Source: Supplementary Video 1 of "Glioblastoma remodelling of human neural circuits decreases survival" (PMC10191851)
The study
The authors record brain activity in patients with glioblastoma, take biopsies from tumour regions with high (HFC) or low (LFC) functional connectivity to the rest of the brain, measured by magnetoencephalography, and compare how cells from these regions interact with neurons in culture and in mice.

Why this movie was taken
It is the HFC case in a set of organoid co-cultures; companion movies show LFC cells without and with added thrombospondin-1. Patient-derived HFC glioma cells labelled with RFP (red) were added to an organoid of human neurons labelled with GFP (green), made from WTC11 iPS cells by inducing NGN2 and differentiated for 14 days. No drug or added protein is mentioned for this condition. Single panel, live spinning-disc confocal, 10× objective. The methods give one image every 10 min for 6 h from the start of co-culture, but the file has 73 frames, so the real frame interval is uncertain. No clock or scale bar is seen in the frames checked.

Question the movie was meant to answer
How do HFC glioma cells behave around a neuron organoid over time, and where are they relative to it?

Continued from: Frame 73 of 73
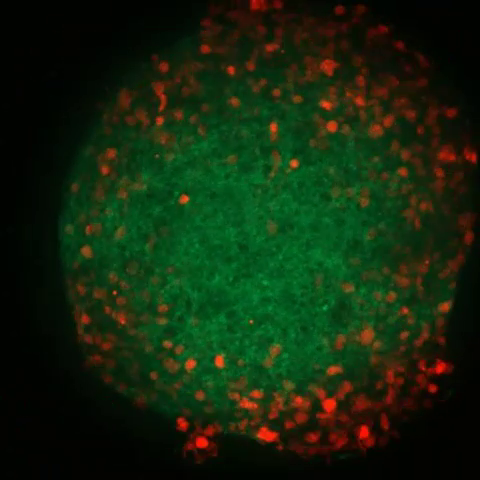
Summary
NGN2-induced neurons form a compact organoid whose neurites and secreted factors could support glioma cells, which can attach to and migrate through neural tissue. At the start, the HFC cells are round, mostly single, and scattered around and over the rim. Through about frame 15 (1.2 h if the file spans 6 h; 2.3 h at 10 min per frame), they converge from all sides, keeping their spacing, so settling or flow probably carries them. The outer inflow falls from about one and a half cell diameters per frame to about a third by frame 28 (2.3 or 4.5 h), when the medium along one flank is largely cleared. A fresh field of cells then roughly doubles it for several frames. A multicellular raft enters by frame 39 and touches the margin by frame 45 (3.7 or 7.3 h).

From about frame 38, a few cells on the neurons extend, step and shorten, probably crawling, while most hold position. The organoid turns about five degrees by frame 40 and then rocks to and fro with its attached cells. By frame 73 (6 or 12 h), a dense collar covers much of the margin, the core remains sparsely occupied and the neuronal mesh looks intact.

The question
The movie answers this partly. The location is clear in projection: HFC cells go from scattered (frame 1) to gathered around and over the organoid's margin (frames 28, 45 and 73). The share of visible cells lying outside the margin falls from about 38% to 13%; cells well inside it roughly double, yet the core stays sparse. Their behaviour is mixed. Early convergence (frames 1 to 8) looks mainly passive; later, some cells elongate and move against their neighbours' drift (frames 38 to 73), which favours attachment and limited crawling.

Attraction is not established. The clearest crawlers do end nearer the core, but they are few, their paths include sideways stretches (frames 15 to 25 and 63 to 69), and most cells that can be followed on the tissue from frame 45 make no net inward progress. Integration into the neuronal tissue is also unproven, because overlap in one plane cannot separate cells on the surface from cells inside. The companion movies show LFC cells, with or without thrombospondin-1, also gathering in a ring with a sparse core, with fewer cells in view, so ring formation alone is not specific to HFC cells. Numbers per added cell and depth would be needed to compare them.

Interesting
1. One cell stays near one spot for more than half the movie, then lengthens, steps and rounds up repeatedly, covering about five diameters toward the centre in roughly 22 frames (43 to 65) before settling. This could be saltatory migration, seen in gliomas elsewhere (PMC5293275). Confidence is moderate, since it is one cell and its depth may change. Three-dimensional tracking with labelled actin and nuclei, with and without myosin II inhibition, would test it.

2. The core stays sparse while the collar thickens, as in both companion movies. Cells may collect on a steep flank or stop where the organoid rests on the well floor, or differences in surface matrix or neurite density may limit entry. The pattern is clear; its cause is uncertain, though its recurrence favours geometry. Inert beads of similar size and density, plus optical sections stained for laminin and neurites, would separate these.

3. The organoid first turns mainly one way, then alternates, by one to two degrees per swing in the later intervals (frames 45 to 73), carrying its glioma cells. Flow or warming currents may rock loosely held tissue; uneven loading by the collar could contribute. Shared motion is fairly certain, while the reversals make a steady glioma-driven torque unlikely. The companion organoids turn less, but each is a single sample. Organoids alone, with beads, or with motility-blocked glioma cells would distinguish these.

